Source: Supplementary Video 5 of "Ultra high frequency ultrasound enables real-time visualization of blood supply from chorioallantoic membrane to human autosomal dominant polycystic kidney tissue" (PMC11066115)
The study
The authors graft cyst-containing kidney tissue from patients with autosomal dominant polycystic kidney disease (ADPKD) onto the chorioallantoic membrane (CAM), the vascular respiratory membrane of a living chick embryo, in the opened egg. They test ultra high frequency ultrasound for following vessels and perfusion without contrast agent.

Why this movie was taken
It is the day 4 recording in a seven-day series after grafting. Left: grey-scale B-mode ultrasound (71 MHz, about 30 µm resolution); moving speckle is read as moving blood cells. Right: "virtual angiography", computed inside the green box by averaging absolute frame-to-frame differences, so brighter means more change; movement of the embryo or tissue can also add signal. The right panel later carries the authors' manual or semi-automatic annotations: cyan for microvessels, red for larger CAM vessels. Original clips last 6 s; playback speed is not stated. Depth scale at right of each panel, in mm (about 0 to 5).

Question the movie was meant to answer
Four days after grafting, is blood flow detectable in the graft and the membrane, and if so, where?

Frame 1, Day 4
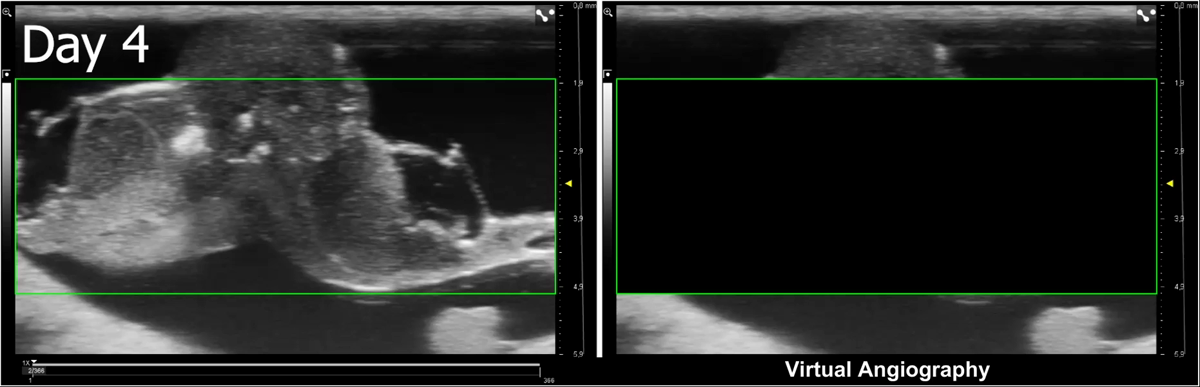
Human kidney tissue from an ADPKD patient sits on the chick's chorioallantoic membrane, the embryo's breathing organ, where heart-driven blood passes through a dense capillary bed to exchange gas. In ADPKD, usually through PKD1 or PKD2 mutations, tubule epithelium proliferates and secretes fluid, ballooning into cysts. Cut off from the patient's circulation, the graft must first live by diffusion, which generally sustains cells only within a few hundred micrometres of blood. A piece millimetres thick therefore needs chick vessels to grow in or join its own surviving vessels. The recording probes whether blood moves in it by day 4.

The graft is probably the speckled mass bulging above the membrane, whose bright sheet continues to one side over dark, probably allantoic, fluid. The thin-walled, echo-poor space beside it could be a cyst or a pocket under lifted membrane. On the other flank, a rounded body about 1.3 mm wide is filled with fine speckle; it could be a cyst with cellular contents or a large blood-filled vessel, since nucleated chick red cells scatter sound well. A still frame cannot show flow. The angiography box is empty because almost no frame differences have accumulated, so it says nothing yet about perfusion.

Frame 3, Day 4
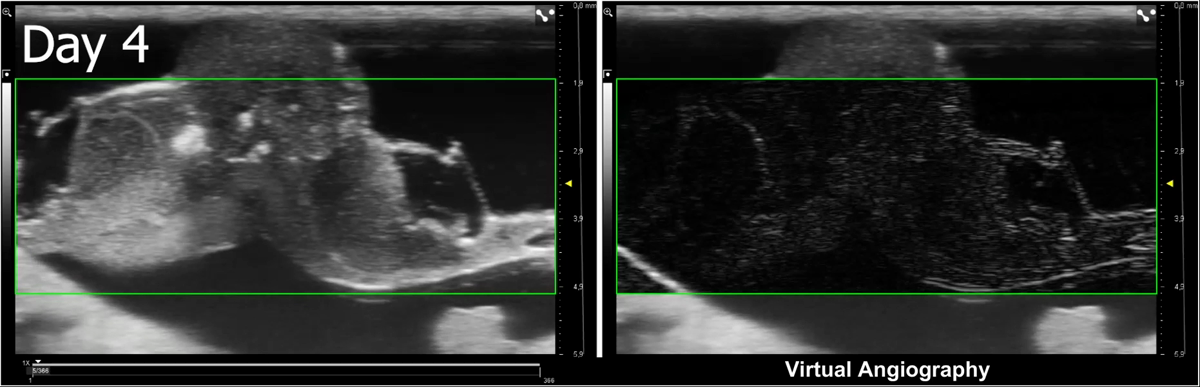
Over these first few frames, the graft and membrane are mostly being moved as a whole, and blood flow cannot yet be separated from that motion. The difference signal is strongest on strongly reflecting boundaries: both faces of the membrane, the wall of the echo-poor space and, brightest of all, the sloping surface beneath the fluid. A slightly displaced edge would do this, whereas flow should fill a lumen. The push probably comes from the embryo below, through its heartbeat, body movement or amnion contractions. If the 366 frames span 6 s, only about 50 ms has passed, a fraction of a chick heartbeat.

The rounded body shows a faint rim around a nearly dark interior, so its speckle is hardly changing. That weakens the blood-vessel reading and favours a cyst with still contents, although stagnant blood remains possible. The graft's diffuse grain forms no channels, so perfusion is unproven. A small lens-shaped gap in the membrane, edged with signal, is a candidate CAM vessel.

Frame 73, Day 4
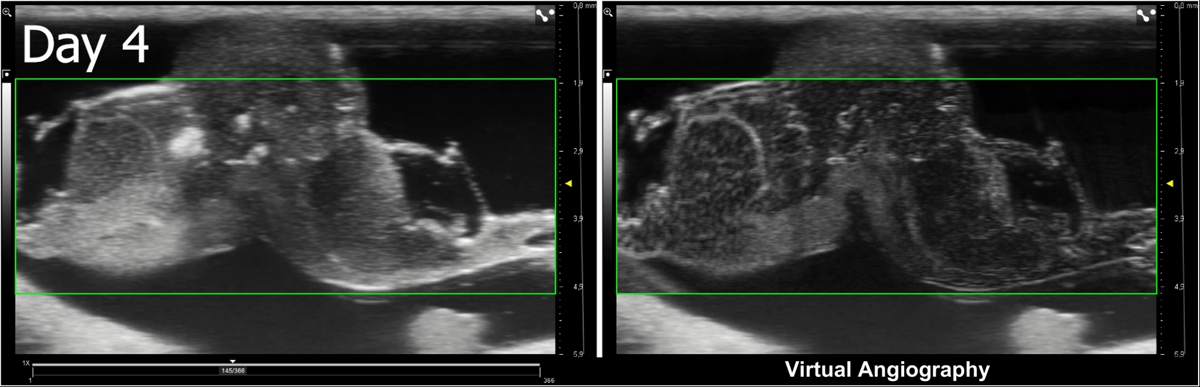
Blood is now probably moving through the chick membrane directly beneath the graft, while the embryo below shifts away. The difference signal has filled a smooth, even wedge between the rounded body and the notch under the graft, then continues as curved streaks over the notch and down the other limb. Flowing nucleated red cells reshuffle their speckle from frame to frame, so their average becomes uniform across a lumen, whereas nudged tissue keeps a coarse grain and bright edges. The wedge appeared early and persisted over several heartbeats, so it is probably one or more large CAM vessels, though grey-scale alone shows no clear wall.

After a brief jolt at the start, the embryo's sloping surface draws back by about 0.2 to 0.3 mm, mostly 1 to 2 s into the clip if 366 frames span 6 s, probably by its own movement or an amnion contraction. The membrane on that side follows by less than 0.1 mm or so, and the fluid gap widens. The surface's difference signal becomes a broad smear as its edge moves.

The rounded body has gained a coarse grain, which fits passive jostling better than brisk flow. Inside the graft, small arcs outline bright reflectors, without a convincing channel, so perfusion there remains unproven.

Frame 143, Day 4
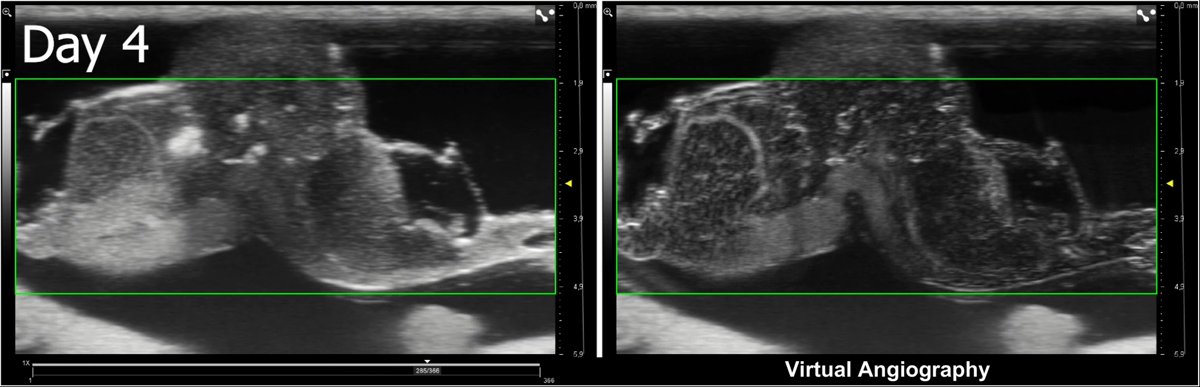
Blood flow through the chick membrane beneath the graft continues steadily, and the embryo's heartbeat now shows as a regular rocking of the tissue. Membrane, rounded body and graft rise and fall together every 0.30 s, or about 200 beats per minute, if 366 frames span 6 s. That is close to the 206 to 231 reported for the second half of incubation (PMC6891743). The rocking measures about 35 µm at the rounded body, 20 to 25 µm in the graft and 14 µm in its far lobe.

This rhythm separates flow from jostling. Speckle in the graft and the rounded body returns almost unchanged one beat later and even five beats later, as fixed tissue should. In the wedge, over the notch and down the far limb it is largely replaced within 33 ms and does not return, as expected when red cells keep entering and leaving a lumen. The growing smoothness of the map reflects longer averaging rather than faster flow.

The rounded body's contents are therefore rocked, not flowing or drifting, which favours a solid or gel-like filling. The graft shows only scattered arcs and no continuous channel to the membrane, so chick blood supply to the human tissue remains undemonstrated, although capillaries below the 30 µm resolution could be missed.

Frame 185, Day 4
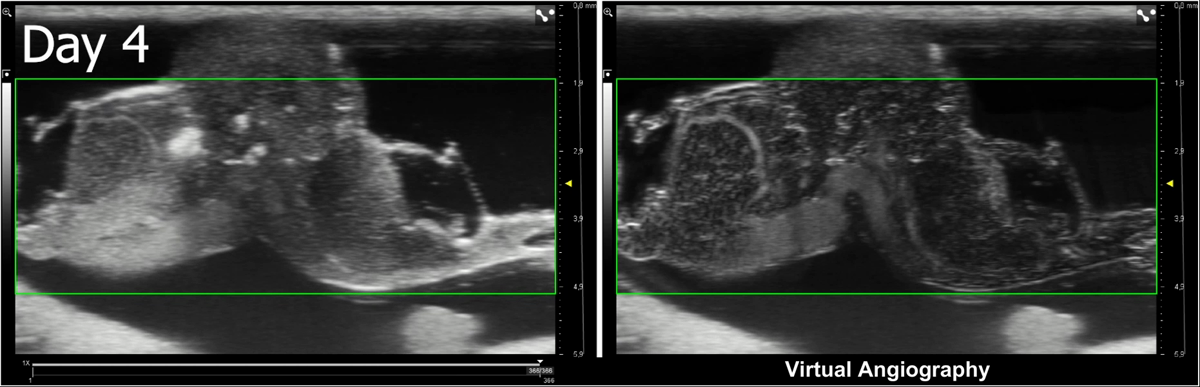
Circulation in the membrane beneath the graft holds steady to the end of the clip. If 366 frames span 6 s, this last stretch covers about 1.3 s, or four to five heartbeats, and the tissue still rocks by a few tens of micrometres with each beat. The wedge, the arch over the notch and its descending limb keep the same outline and smooth texture, so the presumed CAM vessels show no lasting widening and gain no branches, and growth would not be expected in seconds.

Within the strongly reflecting tissue beside the wedge, small dark slits ride up and down with the beat but keep their place in the tissue, while an adjacent bright streak changes shape back and forth. That change does not follow the beat clearly, so reflectors slipping through the imaging plane are as likely a cause as pulsing blood next door, and neither shows a perfused channel.

The rounded body and graft keep their coarse grain and scattered arcs. Day 4 therefore supports flow in the membrane touching the graft, but not yet resolvable flow inside the human tissue.

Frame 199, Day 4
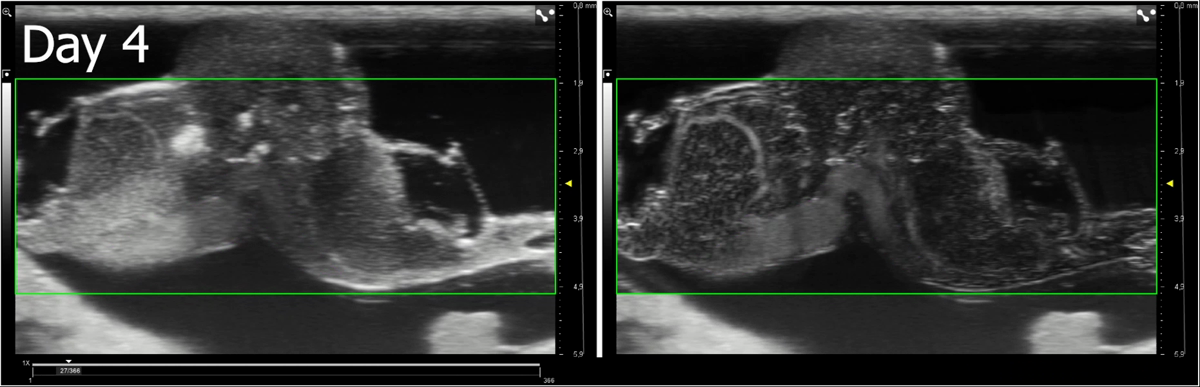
The chick circulation runs past the graft's underside in what the authors now read as one continuous CAM vessel: their outline joins the wedge, the arch over the notch and the descending limb. This favours the single curving vessel over the several adjacent ones I had left open, though it is an interpretation of the same difference signal rather than independent proof. By the depth scale, the outline is roughly 0.35 mm across at its descending limb, 0.4 mm at the arch and 0.7 mm at the wedge, consistent with a large CAM artery or vein, perhaps cut obliquely. The speckle that is renewed from frame to frame fills only about half to two-thirds of that area and spares the lower margin and both tips, so the lumen is probably somewhat smaller. Its arched course suggests that the membrane is folded or drawn up against the graft.

The outline also takes in part of the bright mass I had called tissue, and some of that echo is renewed like blood. A small bump on its upper edge could be a branch origin, but no channel leads from it into the graft, and no microvessels are marked here. The clip is replaying, so no new vessel has formed, and supply to the human tissue remains undemonstrated.

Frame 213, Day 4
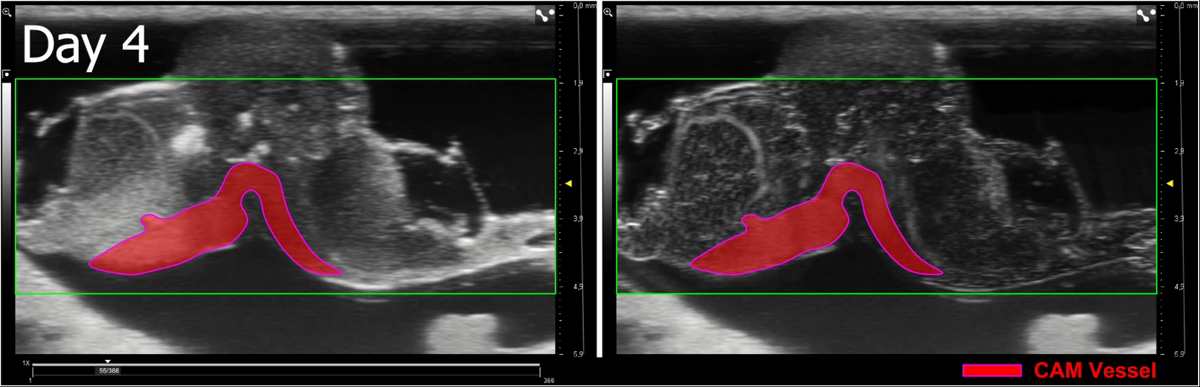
The CAM circulation beneath the graft shows no visible change, which is expected because 28 image frames cover only about 0.5 s if 366 span 6 s, roughly two embryonic heartbeats. The presumed vessel keeps its course and width in grey-scale. The angiography map is now essentially fixed, so the returning outline marks the same flow signal and adds no new evidence.

Within the wedge, the signal drops across a nearly vertical boundary lying below bright reflectors in the graft. That is probably acoustic shadowing, so it should not be read as slower blood there. The outlined vessel tapers at both ends, more likely because it leaves the imaging plane than because it ends. A fainter curved streak beside the descending limb stays outside the outline; it could be a moving wall or a smaller vessel.

The graft interior still shows only scattered arcs, so chick blood passes beside the human tissue without a demonstrated route into it.

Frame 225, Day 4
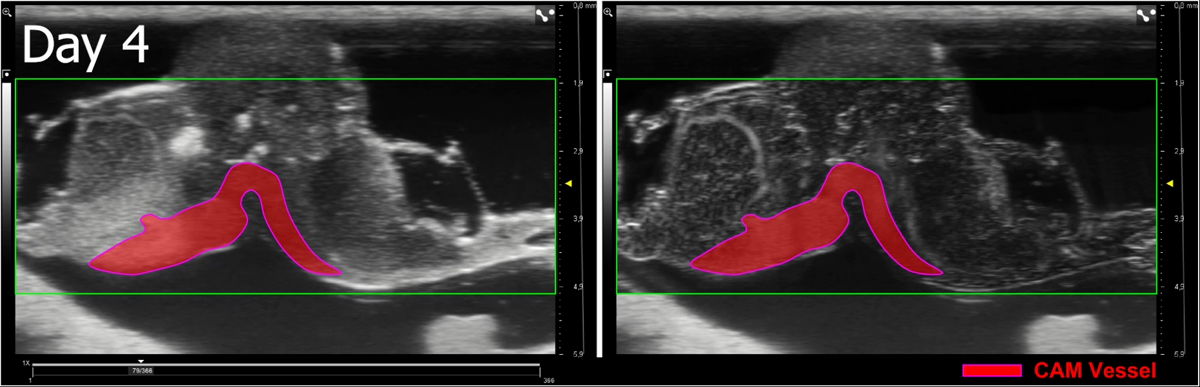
The embryo begins to draw away beneath the chick membrane while blood keeps passing under the graft. Over 24 image frames, about 0.4 s if 366 span 6 s, its sloping surface withdraws by roughly 0.1 mm, widening the gap of probable allantoic fluid, while the bright mass beside the wedge settles by only about 0.02 mm. On top of this drift, membrane and graft rock by about 20 to 40 µm with each heartbeat, and this interval holds one or two beats. The presumed CAM vessel keeps its course and width apart from this motion.

The darker part of the wedge continues upward into the tissue above it, beneath a strong reflector. One echo drop crossing both blood and tissue supports the acoustic-shadow reading over a regional difference in flow. In grey-scale the speckle also runs across the vessel's upper outline without a distinct wall, so that border rests mainly on the difference map and the vessel's true width is uncertain there.

The graft still shows no perfused channel, and its supply remains undemonstrated.

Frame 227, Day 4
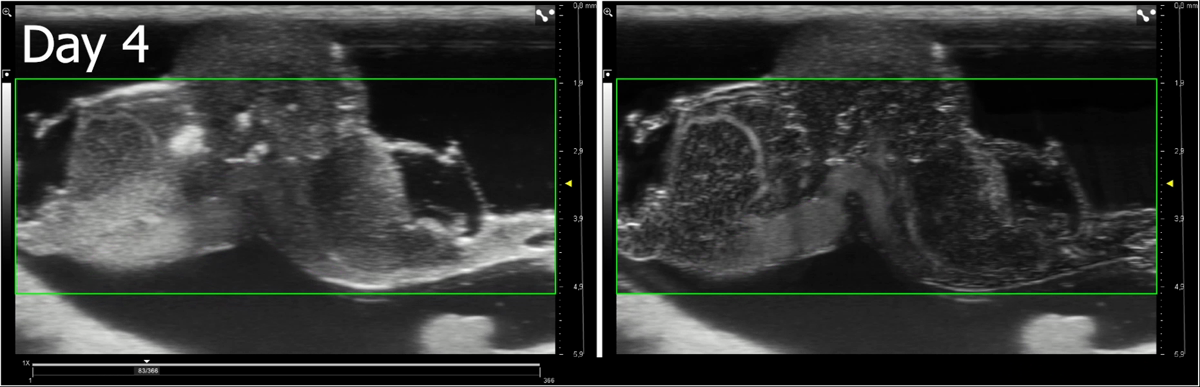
The chick circulation beneath the graft shows no visible change. Four image frames cover only about 0.07 s if 366 span 6 s, a fraction of a heartbeat, so the vanishing outline is the annotation switching off and does not mean flow has stopped.

The uncovered signal runs smoothly from the wedge over the notch, supporting one curving CAM vessel, but it weakens down the far limb and fades before the outline's tip. That stretch probably leaves the imaging plane or returns less echo, so slower blood cannot be inferred. The wedge's other end also grades into coarse grain, making the vessel's extent there a judgement. A thin reflective line follows its underside, probably the vessel wall and the membrane's lining against the fluid.

A faint, smooth haze lies above the arch at the graft's base, outside the authors' outline. Unresolved small vessels could produce it, but so could tissue motion, and it forms no channel, so graft perfusion remains undemonstrated.

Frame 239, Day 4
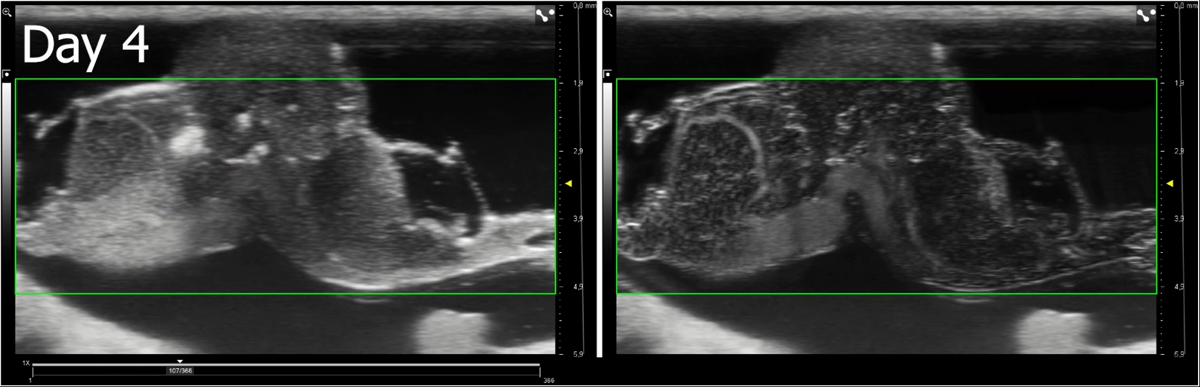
The embryo keeps drawing back beneath the membrane while the presumed CAM vessel holds its arched course. Over these 24 image frames, about 0.4 s if 366 span 6 s, the near part of its sloping surface retreats by up to about 0.1 mm, and the bright mass follows by only about 0.02 mm. A rounded structure about 1 mm wide in the probable allantoic fluid slides sideways by about 0.1 mm toward the arch and its flat top begins to dome. The graft and membrane also rock with each heartbeat. The streak and slits in the bright mass vary in shape from frame to frame beyond this shared motion, which may be reflectors crossing the imaging plane.

The bright mass lies largely beneath the rounded body, while the echo falls off beneath the graft's strong reflectors. Fluid absorbs little sound and can brighten whatever lies behind it, but the rounded body's own speckle stays fixed through the beats, so a solid or gel-like filling is at least as likely. Dense blood or strongly scattering tissue could also be bright, so brightness alone cannot mark where the vessel ends.

The difference map is effectively fixed: the graft's base still shows only haze, and its blood supply remains undemonstrated.

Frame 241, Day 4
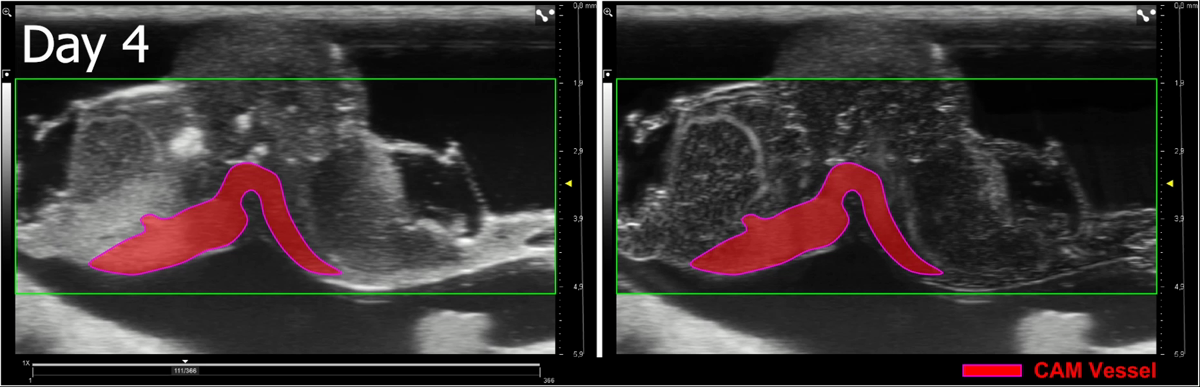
The chick circulation beneath the graft shows no visible change. Four image frames span only about 0.07 s if 366 span 6 s, so the returning outline is annotation and adds no flow evidence.

The vessel's crown lies just under a bright reflector at the graft's base, so chick blood probably passes very close to human tissue, within diffusion range if that border is right.

One earlier statement needs softening: I said no channel leads from the bump on the outline, but the rounded body's rim fades down toward it. That rim is a fairly smooth band about 0.1 mm wide, so a small vessel in a cyst wall feeding from the bump is possible. A reflective wall rocked by the neighbouring pulse would look similar, no clear join is visible, and the authors leave the rim unmarked. Blood supply to the human tissue therefore remains undemonstrated.

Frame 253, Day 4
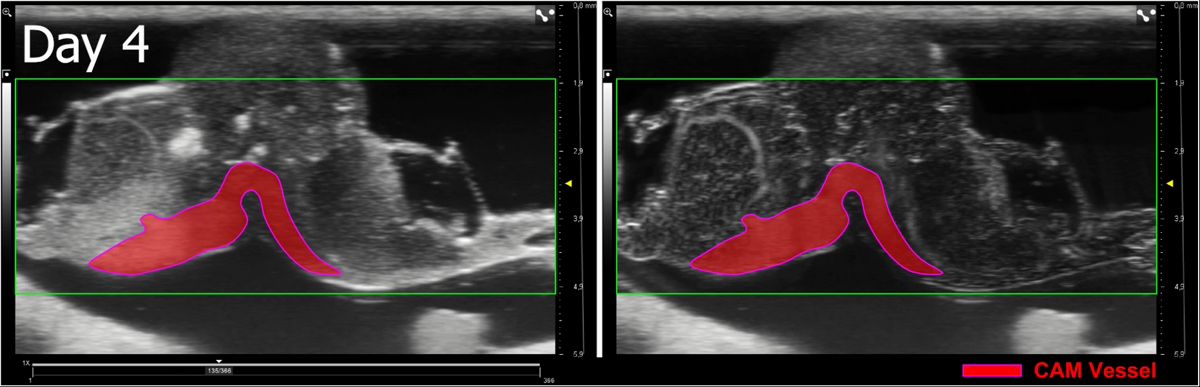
The embryo comes to rest beneath the membrane and only the heartbeat still moves the tissue visibly. Over these 24 image frames, about 0.4 s if 366 span 6 s, its sloping surface settles by no more than a few tens of micrometres. The rounded structure in the probable allantoic fluid slides about 0.1 mm further toward the arch. Membrane, rounded body and graft rise and fall together by 20 to 40 µm once per beat. The pulse is thus resolved as rocking of the whole tissue, but not as a widening of the presumed CAM vessel.

The probable allantoic fluid makes a useful comparison: it stays almost echo-free and gives little difference signal, as cell-poor fluid would even if it were moving. The rounded body is clearly speckled, and its speckle returns to the same pattern after each beat, so its contents are probably solid or gel-like: a nodule, or a cyst packed with clot, debris or protein. Related grafts contained cysts with debris or blood (PMC9330914).

The map and outline add no new flow evidence, and chick blood supply to the human tissue remains undemonstrated.

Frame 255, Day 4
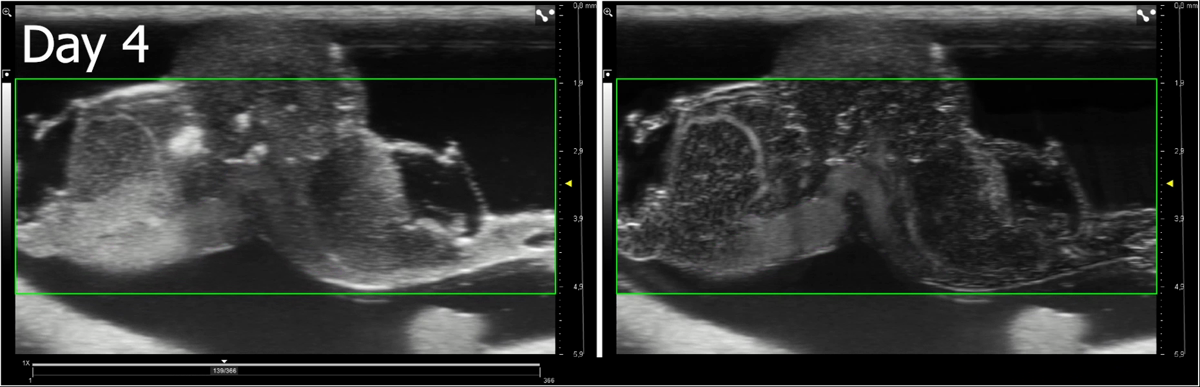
The chick circulation beneath the graft shows no visible change. Four image frames span only about 0.07 s if 366 span 6 s, so the outline's disappearance is again annotation and the flow evidence is the same.

The uncovered map does allow a closer look at the possible link between the CAM vessel and the rounded body. The body's rim bends as it descends, and a faint tail approaches the vessel's upper border near the outlined bump, where the smooth flow-like signal begins. The bump itself does not stand out as a separate channel. A small vessel in a cyst wall could follow this path, but so could a reflective wall anchored beside the pulsing vessel and rocked by it. The rim is also brighter than the contents in grey-scale, which fits either reading. Continuity is therefore suggested a little more than before but not shown, and blood supply to the human tissue remains undemonstrated.

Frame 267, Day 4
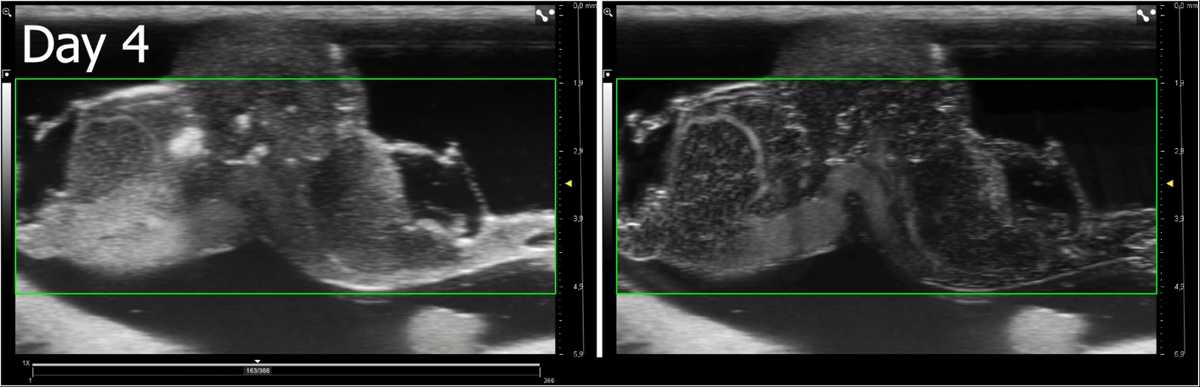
The chick circulation beneath the graft keeps its course over these 24 image frames, about 0.4 s if 366 span 6 s. The presumed CAM vessel keeps its arch, and membrane and graft rock once or twice with the heartbeat. The slits and streak in the bright mass vary in echo strength without a clear beat of their own.

One small event occurs in the probable allantoic fluid: a tiny reflector just above the embryo's sloping surface vanishes at the start, returns, and is bright by the end of the interval. It is probably a particle crossing the imaging plane, perhaps cell debris or urate, since the chick allantois stores nitrogenous waste. A point on a thin fetal membrane turning to face the probe would look similar. It moves little sideways, so no brisk in-plane fluid movement is evident there. It lies outside the angiography box and says nothing about blood flow.

The human tissue's blood supply remains undemonstrated.

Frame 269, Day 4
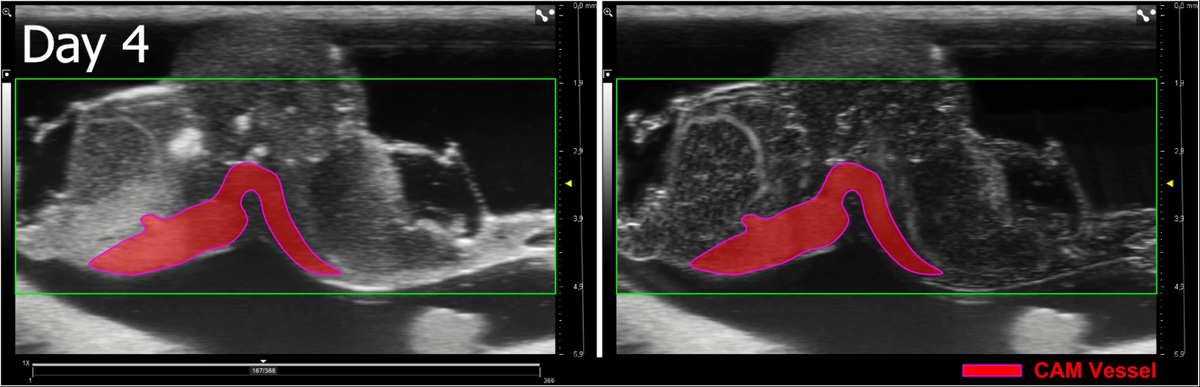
The chick circulation beneath the graft shows no visible change. Only four image frames pass, about 0.07 s if 366 span 6 s, a quarter of a heartbeat, so the presumed CAM vessel has no time to remodel. The returning outline retraces the same flow signal and adds no new evidence.

The tiny reflector in the probable allantoic fluid nearly disappears by the end of this interval without moving sideways. It has already come and gone once, so something carries it through the thin imaging plane and back. The beat-driven rocking of the tissue around the fluid could do this, whether it is a suspended particle or a point on a thin membrane tilting toward and away from the probe. Ordinary echo flicker would look the same over so few frames, so this is only a weak hint of fluid movement.

Inside the graft, the haze above the arch and the rim of the rounded body stay unmarked and unchanged. Blood supply to the human tissue remains undemonstrated.

